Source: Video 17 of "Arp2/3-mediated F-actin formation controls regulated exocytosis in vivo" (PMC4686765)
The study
The authors image salivary glands of third-instar Drosophila larvae, dissected and kept alive in culture. The secretory cells hold large granules (3–8 µm in diameter) filled with mucin-type cargo, which fuse with the apical plasma membrane, facing the gland lumen. The study asks how actin and its regulators behave during secretion and what they do in it.

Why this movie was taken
To follow F-actin and Arp3, a subunit of the Arp2/3 complex that nucleates branched actin, together in a secreting gland. The gland expresses Lifeact-Ruby (red, left panel; labels F-actin) and Arp3-GFP (green, right panel); the panels appear to show the same field. Cargo and membrane are not labelled. No drug or RNAi is mentioned for this movie. Confocal live imaging; the printed clock, read as h:min:s, runs from 00:00:00 to 00:02:50. The frame interval is not stated. Scale bar 5 µm.

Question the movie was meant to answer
Where and when do the F-actin and Arp3 signals change at individual granules during secretion, and how do the two compare in time?

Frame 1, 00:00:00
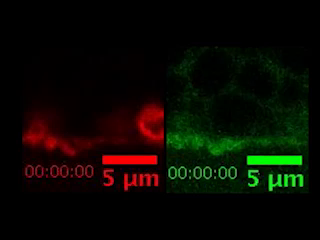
These salivary gland cells package mucin-type glue into giant granules and release it into the gland lumen across the apical membrane. Work in this gland shows that an unfused granule carries little F-actin. After fusion, its membrane, now continuous with the apical surface, acquires an actin coat, and myosin II is recruited to help squeeze out the viscous cargo. Arp2/3 nucleates branched filaments on the sides of existing ones, so the movie can test whether Arp3 arrives before, with or after the F-actin on each granule.

At this moment the cell is probably already secreting. Lifeact marks the apical cortex, with the lumen below it, and surrounds one granule about 4 µm across at the edge of the field, most likely one that has already fused. The brighter clumps along the cortex on the other side may be remnants of earlier fusions or folded apical membrane. Arp3 is spread through the cytoplasm and concentrated along the apical cortex. A diffuse Arp3 haze, brighter than most of the cytoplasm, lies over the F-actin-coated granule but forms no distinct ring there. Rounded gaps in the cytosolic Arp3 show where granules exclude it. The large one just above the apical membrane, flattened to about 5 × 3 µm, has no clear coat of either marker, so it is presumably still unfused and is the one to watch.

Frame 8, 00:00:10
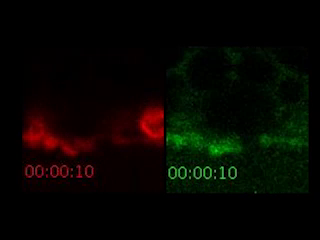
The large granule above the apical membrane has probably just fused. Within one 10 s time step, the apical cortex beneath it has opened: the Arp3 band, continuous before, now has a gap about 1.5 µm wide, and the thin F-actin line is interrupted at the same place. The granule has also swollen, its Arp3-free interior growing from about 5 × 3 µm to nearly 7 × 5 µm and reaching down into the gap. Sudden swelling and rounding marks fusion onset in this gland (PMC10501449), although the enlargement here is greater than the typical 27% in area, so part of it may be the granule moving into the focal plane. The cortex could have cleared slightly before the membranes fused, since F-actin clearance is reported to precede the pore (PMC10038153), and the interior does not yet contain the faint diffuse signal seen in the lumen.

Neither F-actin nor Arp3 has formed a clear coat on this granule yet, so coat assembly, if it comes, follows the opening of the cortex. This gives a starting point for timing the two markers.

The neighbouring F-actin-coated granule keeps its strong coat and looks only slightly smaller, which could be slow squeezing or a small shift in focus. It still shows no distinct Arp3 ring.

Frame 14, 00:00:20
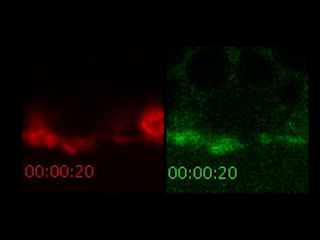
The granule has most likely opened to the lumen. Its interior, nearly free of signal 10 s ago, now holds an even haze at about half the luminal level in the Arp3 channel, and in the Lifeact channel it already matches the lumen. The unfused granules deeper in the cell stay dark. A rise toward the luminal level in both channels is what a fusion pore would produce if luminal fluid were entering a swollen granule, and a dextran infused into the lumen of these glands fills a fused granule in the same way within about 20 s. The haze is therefore better read as luminal contents than as Arp3 gathering on the membrane. The lost dark outline does not mean that the granule has shrunk.

The cortical opening persists in both markers, though the Arp3 band beside it now tapers into the gap and narrows it slightly. Neither marker has built a clear coat about 10 s after the cortex opened, so no order of arrival can be read yet.

The neighbouring F-actin-coated granule has a smaller, partly filled-in centre, which favours slow squeezing, still without a distinct Arp3 ring.

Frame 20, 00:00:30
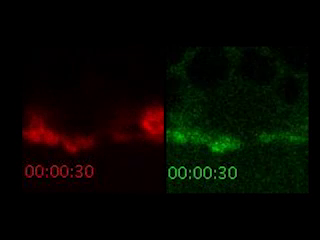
The fused granule still has no clear coat about 20 s after the cortex opened, while its interior keeps filling. The haze inside is now about 60% of the luminal level in the Arp3 channel, and equal to it in the Lifeact channel. The unfused granules still exclude it, which strengthens the case for an open pore. No Arp3 rim accompanies the haze, so it does not report recruitment.

Lifeact shows a trace of extra signal at the granule's far side, between the deeper granules. That would fit the first filaments there, but it is close to the luminal haze and needs to strengthen before it counts.

The opening in the apical cortex persists in both markers. The Arp3 taper that seemed to narrow it has drawn back, so the earlier hint of closure was probably only a fluctuation. A passage that stays open would let cargo drain, although release itself is unlabelled.

The neighbouring granule keeps its strong F-actin coat around a dimmer centre and shows little further shrinkage. It still has no Arp3 ring, and the diffuse Arp3 over it is weaker than at the start.

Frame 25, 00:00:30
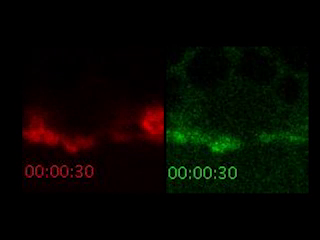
The clock still reads 00:00:30 and both markers keep the same pattern, so this is the same time point shown again and the gland has not advanced. It adds no time to the roughly 20 s since the cortex opened, and the fused granule still has no coat of F-actin or Arp3.

The trace of Lifeact at the granule's far side is still present, at about the same strength. Because this is the same exposure, its persistence cannot decide whether it is first filaments or noise on the luminal haze; only the next time point can. The cortical opening and the neighbouring granule's F-actin coat without an Arp3 ring hold up, whereas slight differences in how clear that granule's centre looks say nothing about squeezing. The order of arrival of the two markers remains open.

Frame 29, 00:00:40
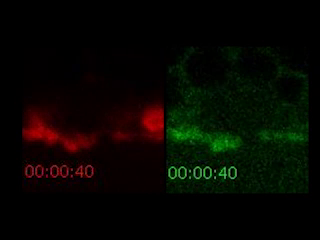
The F-actin-coated granule near the fused one has most likely contracted further. Its Lifeact ring has closed around the dim centre, leaving an almost solid, slightly smaller body. This filling-in is larger than the flicker seen when the previous time point was repeated, so it fits a coat squeezing out the remaining cargo, although a focal plane now grazing the coat would look similar. Arp3 still forms no distinct ring there, and its diffuse haze over this granule has weakened since the start, but that haze is too coarse to say whether Arp3 sits on the coat.

The fused granule has no continuous coat about 30 s after the cortex opened, and its interior has nearly reached the luminal level. Lifeact now forms a small distinct spot at the deep pole, the side farthest from the opening, where the trace was 10 s ago. It stands above the haze on both sides, so it is probably early F-actin. Arp3 is slightly patchy along the same deep side without any rise above the haze, which sets no order of arrival. The opening in the apical cortex persists in both markers, with no sign of resealing.

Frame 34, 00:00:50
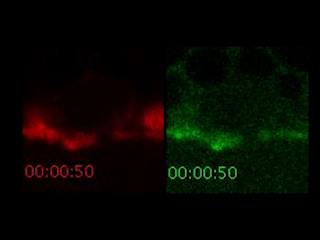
The fused granule is now starting to build its F-actin coat, about 40 s after the cortex opened. Lifeact traces a very faint, broad arc from the cortex on one side, over the granule's deep face and down the other. It holds through this time point and passes through the weak spot seen at 40 s, which was therefore probably early actin. The flanks nearer the cortex and the deep pole are already marked, while the deep shoulder between the pole and one flank lags. In other work actin spreads over the granule directionally from the plasma membrane (PMC10038153). This single plane, sampled every 10 s, shows no clear sweep from the opening but is too slow to exclude a fast one.

The arc encloses a rounded body nearly 8 µm wide, which confirms that the granule swelled rather than shrank while its interior filled. Arp3 shows no matching rim, only the luminal haze inside, so F-actin is the first marker detectable as a coat. A thin Arp3 layer could still be hidden.

The cortical opening persists. The neighbouring granule's F-actin has dimmed slightly, perhaps early disassembly after squeezing.

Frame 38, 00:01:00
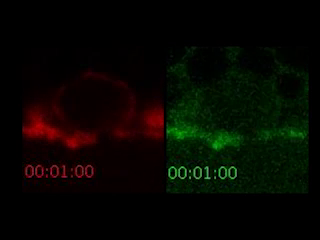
The fused granule has now assembled a clear F-actin coat, about 50 s after the cortex opened. The faint Lifeact arc of 10 s ago has become a thin, nearly continuous shell about 7.5 µm across, along the deep pole and both flanks, down to the apical cortex beside the opening. This settles the earlier doubt: the faint arc was real actin. It also strengthens the case that the opening marked fusion. Most of the circumference brightens within one 10 s step, with one deep shoulder weaker than the rest. That fits either assembly over the whole membrane or a fast wave from the apical membrane; in a surface reconstruction from the same study, such a wave covers a granule in about 10–15 s.

The shell is still wide and rounded, so its assembly precedes any obvious squeezing. Arp3 shows no rim that stands out by eye, but averaged around the shell it now rises slightly above the interior for the first time. F-actin is thus clearly ahead in visibility, though perhaps not far ahead in arrival. The formin Diaphanous, which builds linear filaments on fused granules in this gland (PMC10501449), is a likely source of the first ones.

The neighbouring granule's F-actin dims again, which better supports disassembly after contraction. The cortical opening persists.

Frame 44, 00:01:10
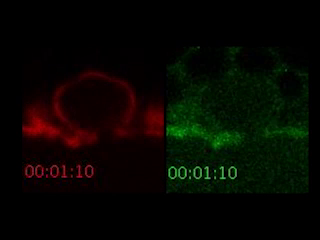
The fused granule is thickening its F-actin coat quickly, about 60 s after the cortex opened. In one 10 s step the thin Lifeact shell has become a brighter, sharper and more even rim around the deep pole and both flanks, ending near the edges of the cortical opening. All stretches brighten together, with the lagging deep shoulder catching up, so from here the coat is growing over the whole membrane, however its first filaments spread.

The granule is only 2–3% narrower than before, so most of the actin is accumulating before strong squeezing. Its outline is slightly uneven, with a shallow dent on one deep shoulder, perhaps from uneven tension or pressure from the unfused granules behind it.

Arp3 still forms no rim that the eye can follow, but its average around the shell has edged up again. A weak Arp3 layer is therefore probably building at the same time as F-actin, hidden by the cytosol outside and the luminal haze inside. The opening persists, and the neighbouring granule's F-actin continues to fade, consistent with disassembly.

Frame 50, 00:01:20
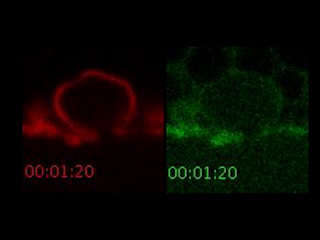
The fused granule now shows its first visible Arp3 rim, about 70 s after the cortex opened and 30 s after its first faint F-actin arc. The rim is weak and patchy, clearest on the flank facing a small unfused granule and just traceable over the deep side, where it follows the Lifeact shell. Cytoplasm pressed between the two granules could add to it on that flank. Averaged around the shell, however, Arp3 has risen over each of the last three time points, including stretches away from that granule, so recruitment is probably real and began before the eye could pick it out. F-actin is much brighter for the same fraction of its rise, so the true gap between the markers may be only 10–20 s. Arp2/3 joining filaments started by another nucleator, such as a formin, remains possible.

F-actin keeps accumulating around the whole shell, which brightens again and is another 3% narrower, so slow contraction may have started. The dent on the deep shoulder persists, suggesting uneven coat tension or pressure from neighbours. The cortical opening persists, and the neighbouring granule's F-actin continues to fade.

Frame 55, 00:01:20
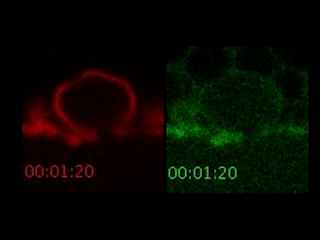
The gland has not advanced: the clock still reads 00:01:20 and both markers keep the same pattern, so this is the same time point shown again. The fused granule remains about 70 s past the opening of the cortex, with a wide, dented F-actin shell that has narrowed by only about 5% since it first appeared.

The faint Arp3 rim on the flank facing the small unfused granule is still there, while over the deep side it barely rises above the haze. Because this is the same exposure, its persistence argues only against a compression effect. On that flank it cannot separate recruitment to the granule membrane from cytoplasm pressed between two granules. The next time points must show the rim strengthening along the shell, including where no granule lies alongside.

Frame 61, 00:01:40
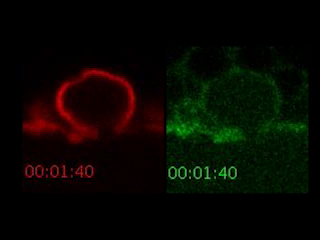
The fused granule has recruited more Arp3 to its membrane, about 90 s after the cortex opened and 50 s after the first faint F-actin arc. By 00:01:30 a thin rim can already be followed over much of the shell, and by 00:01:40 it is a patchy outline over the deep pole and the flank facing the small unfused granule. On the other flank Arp3 is also above the interior, but it merges with Arp3-rich cytoplasm outside. Because the rim now covers stretches with no granule alongside, cytoplasm pressed between two granules no longer explains it well. Arp3 is rising together with the coat, roughly 10 s behind F-actin as a fraction of its growth, which would fit Arp2/3 adding branches to young filaments.

F-actin keeps thickening over the same 20 s, and the shell's weak stretch beside the opening has filled in down to the cortex. The shell is about 5% narrower than at 00:01:20, so the granule is contracting slowly while its coat is still being built. The dent persists and the opening stays clear, while the neighbouring granule's F-actin has almost faded away.

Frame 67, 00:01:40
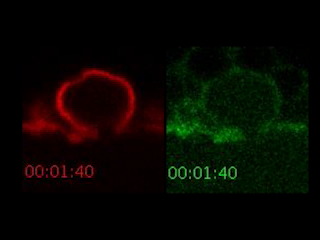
The gland has not advanced: the clock still reads 00:01:40 and both markers keep the same pattern, so this is the same time point shown again. The fused granule remains about 90 s past the opening of the cortex, with a wide, dented F-actin shell that stops at either side of the opening, and no new squeezing.

The repeat helps judge how firm the Arp3 signal is. The thin rim survives over the deep pole and along the flank facing the small unfused granule, and on the other flank it remains hard to separate from the Arp3-rich cytoplasm beside it. Because this is the same exposure it adds no independent support. A later rise along the whole shell would settle it.

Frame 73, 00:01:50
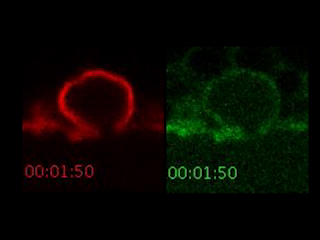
The fused granule now carries Arp3 around most of its F-actin coat, about 100 s after the cortex opened and 60 s after the first faint F-actin arc. The Arp3 rim has become a beaded outline over the deep pole and both flanks. On the flank beside the Arp3-rich cytoplasm, where it could not be separated before, a distinct strand now runs down to the apical cortex, and the opposite lip of the opening has gained Arp3 too. This rise along the shell confirms recruitment to the granule, probably with Arp2/3 adding branches to existing filaments. Both markers are still climbing together, so Arp3 is part of coat growth rather than an addition to a finished coat.

F-actin has filled in the thin stretch at the dent, which is now shallower. The shell has narrowed by another 4%, to about 6.5 µm from 7.5 µm at 00:01:00, so contraction has been slow and steady since the coat formed. The opening is slightly tighter but still clear.

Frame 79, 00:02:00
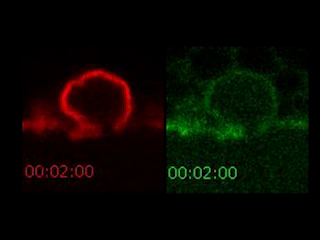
The fused granule is contracting slightly faster, about 110 s after the cortex opened. Its F-actin shell is some 5–6% narrower than 10 s ago, with both flanks drawn inward, and its height from apical cortex to deep pole has shortened by a similar amount. The deep pole keeps its place beside the unfused granules while the apical cortex next to the granule moves inward, as if the coat were pulling the apical surface toward it. The dent on the deep shoulder has sharpened into a small inward fold. Later work in this gland shows that actomyosin squeezes fused granules by crumpling their membrane (PMC10501449), so the fold may be an early buckle, although uneven tension or pressure from neighbouring granules could also produce it. Myosin is unlabelled here.

Arp3 has become a more continuous rim over the deep pole and both flanks, most clearly beside the Arp3-rich cytoplasm, where it had been a beaded outline. Arp2/3 is thus well placed to reinforce the coat as contraction proceeds, but its role cannot be read from timing alone. The opening is tighter yet still clear, leaving a route for cargo into the lumen.

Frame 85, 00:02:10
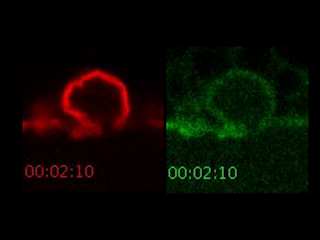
The fused granule keeps contracting, about 120 s after the cortex opened, and its coat is starting to buckle. The F-actin shell is again roughly 5% narrower, with both flanks drawn in while the deep pole stays in place and the apical cortex beside the opening moves further inward. Its smooth curve has become angular, with corners at the deep pole and on both flanks joined by straighter stretches, and the small fold is sharper. A granule evenly inflated by cargo should stay round, so this shape suggests that cargo is leaving and the stiff coat and membrane are crumpling, probably under actomyosin tension. Unfused granules pressing on its deep side could account for some of the flattening.

Arp3 remains a thin, dim rim around most of the shell but has risen again, by roughly a quarter on average, and is clearer where one flank runs down to the apical cortex. It does not concentrate at the fold or corners, so nothing links Arp2/3 specifically to the buckling. The opening remains clear at nearly the same width, so the body of the granule is narrowing while its exit stays open.

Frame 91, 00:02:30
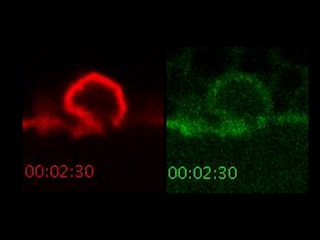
The fused granule is contracting on more sides while its actin coat thickens, about 140 s after the cortex opened. Over 20 s the F-actin shell has narrowed by roughly another 8%, and its deep pole, fixed until now, has begun to move toward the lumen. The clear interior shrinks faster than the outline because the coat has become visibly broader, especially on the flank below the fold and at the neck. New filaments could be adding to it, or existing actin and membrane could be packing into a smaller area, with folds too fine to resolve; the fold itself is now a blunter inward bulge. Cargo is presumably being pushed out through the opening, which is slightly tighter but not closed.

Arp3 still follows the shell, as a wider, grainier rim with more signal at the lip of the opening beside the less Arp3-rich cytoplasm. Its modest change does not show that Arp2/3 drives the thickening, but it remains on the coat during contraction.

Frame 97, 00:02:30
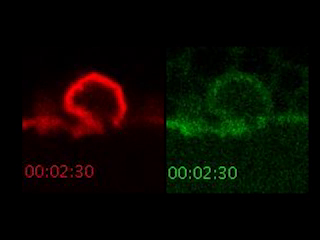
The gland has not advanced: the clock still reads 00:02:30 and both markers keep the same pattern, so this is the same time point shown again. The fused granule remains about 140 s past the opening of the cortex, partly contracted, with a thick, angular F-actin coat, a blunt inward bulge on one shoulder and a narrow but clear exit to the lumen. Nothing here adds to the contraction rate or to the order of the markers.

The repeat does help judge the Arp3 pattern. The rim over the deep pole and upper flanks and the signal at the lips of the opening hold up, but the fine grain along the rim softens with no time passing. The "grainier" rim I described should therefore not be read as Arp2/3 clustering. Whether Arp3 stays on the coat as the granule shrinks further needs the next time point.

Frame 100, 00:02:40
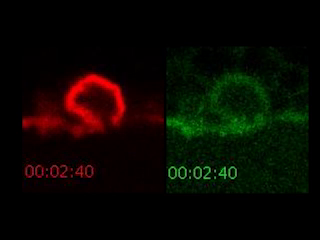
The fused granule keeps contracting, about 150 s after the cortex opened, and its Arp3 band looks stronger as it does. The F-actin shell is roughly 5% narrower, and its deep pole has moved a little further toward the lumen. Its clear interior shrinks again as the coat broadens on the folded flank and neck. This steady, slow inward movement on several sides fits squeezing of viscous cargo rather than sudden collapse.

Arp3 stays on the coat: its thin rim is now a broader, smoother and nearly complete band that follows the shrinking shell. Its brightness along the rim is only about a fifth above that of 30 s ago, while the shell's circumference has fallen by about 15%. Packing of existing Arp3 into a smaller area could therefore explain most of the gain, and continued recruitment is possible but not shown.

Arp3 also now spans much of the opening, where it has been building gradually and where Lifeact still leaves a slightly tighter gap. This could be recruitment to the narrowing neck, or neck membrane just outside the focal plane; it does not show that the pore has closed.

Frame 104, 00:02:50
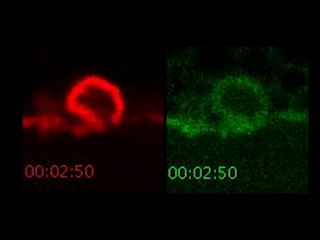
The fused granule is still squeezing as the movie ends, about 160 s after the cortex opened. Its F-actin shell is roughly another 4–5% narrower, the deep pole has moved further toward the lumen, and the clear interior shrinks as the coat broadens on the folded flank and deep side. The deep pole is rounder, so the buckling I described is not simply sharpening; the coat may be smoothing as it thickens.

Arp3 stays on the shrinking coat as a nearly complete band, slightly brighter along the rim, about as expected from packing into a smaller area. It still spans much of the opening, where Lifeact leaves a narrow gap; persistence makes noise unlikely but does not show closure.

For this granule, F-actin was detectable as an arc about 40 s after the cortex opened. Arp3 rose above background around the shell at about 50–60 s and as a visible rim at 70–80 s, with slow narrowing from about 60 s that was clear by 110 s. Arp3 therefore joins a coat that is just forming, too close behind F-actin to say which process starts it, and stays on it through contraction. Timing alone cannot show that it is required.

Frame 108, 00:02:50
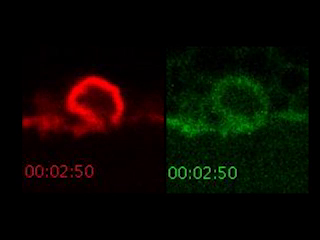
The gland has not advanced: the clock still reads 00:02:50 and both markers keep the same pattern, so this is the last time point shown again. The fused granule remains about 160 s past the opening of the cortex and only partly squeezed, with a thick F-actin coat, a clear interior and a narrow Lifeact gap at the neck. The movie therefore ends before it shows whether the granule empties fully, the neck closes or the coat disassembles, as F-actin on the neighbouring granule appeared to do earlier.

The nearly complete Arp3 band and the signal across much of the opening hold up in the repeat, but the fine grain along the band shifts with no time passing, so it should not be read as Arp2/3 clustering. For this one granule, F-actin is visible first and Arp3 follows closely, while the body narrows slowly from early coat assembly onward.

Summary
Drosophila salivary gland cells store mucin-type glue in giant granules, which fuse with the apical membrane. In this gland, an actomyosin coat is known to help expel the viscous cargo. The movie follows one such granule. At 00:00:00 it lies uncoated above an unbroken apical cortex. By 00:00:10 the cortex beneath it has opened and the granule has swollen, from about 5 × 3 µm to nearly 7 × 5 µm. Between 00:00:20 and 00:00:50 its dark interior fills to the faint signal level of the lumen in both channels while unfused granules stay dark, which strongly suggests an open fusion pore. F-actin appears as a spot at the deep pole at 00:00:40, a faint arc at 00:00:50 and a nearly continuous shell by 00:01:00, then thickens. Arp3 rises just above background around the shell at 00:01:00–00:01:10, becomes a visible rim at 00:01:20–00:01:30 and follows most of the shell by 00:01:50. The shell narrows slowly from about 00:01:10, more clearly from 00:02:00, going from about 7.5 µm (00:01:00) to 4.7 µm (00:02:50) measured along the coat. Its height shortens in step, at first mainly because the apical cortex beside it is drawn inward. This presumably expels cargo. A neighbouring granule, already coated at the start, fills in by 00:00:40, then loses its F-actin. The followed granule is only partly squeezed when the movie ends.

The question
The movie answers this partly. Both markers accumulate on the fused granule's membrane after the cortex opens and the interior fills. To the eye F-actin leads by about 30 s or more, a shell at 00:01:00 against an Arp3 rim at 00:01:20–00:01:30. Most of that lag reflects brightness: averaged around the shell, and as a fraction of their growth, Arp3 follows F-actin by only about 10 s, one time step. That fits other work in this gland, where Arp3 was detected 5.5 ± 10.9 s after Lifeact (PMC10038153). Place is therefore clear and close succession is clear, but true recruitment order is not. Late brightening of Arp3 during contraction may be mostly packing into a smaller area. Ten-second sampling in one plane also cannot tell assembly over the whole membrane from a fast wave starting at the apical membrane, as reported elsewhere. Only one granule is followed from before fusion, and timing does not show that Arp2/3 is required.

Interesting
1. The granule's interior reaches the luminal level about 30–40 s after the cortex opens, before a continuous coat forms. The haze is best read as lumen contents entering, not early Arp3. Moderate to high confidence, because it rises in both channels and matches dextran filling in these glands; its source is unknown. Dextran in the lumen of this genotype would test it.

2. The neighbouring granule has strong F-actin but no distinct Arp3 ring as it closes. A diffuse Arp3 haze over it halves as its F-actin fades, so Arp3 may be present but unresolved and leave with the coat. Low confidence, since the granule is cut by the field edge; following many granules to completion would tell.

3. The shell narrows by nearly 40% while a Lifeact gap persists at the neck, although Arp3 gradually fills much of it from about 00:02:20. In this gland Arp2/3 is reported to be needed for pore expansion and stabilisation, and myosin II for its constriction (PMC10501449), so neck actin may be regulated separately. Moderate confidence in the Lifeact gap, low in the mechanism here; image labelled cargo, membrane and myosin in 3D, with Arp3 knockdown.

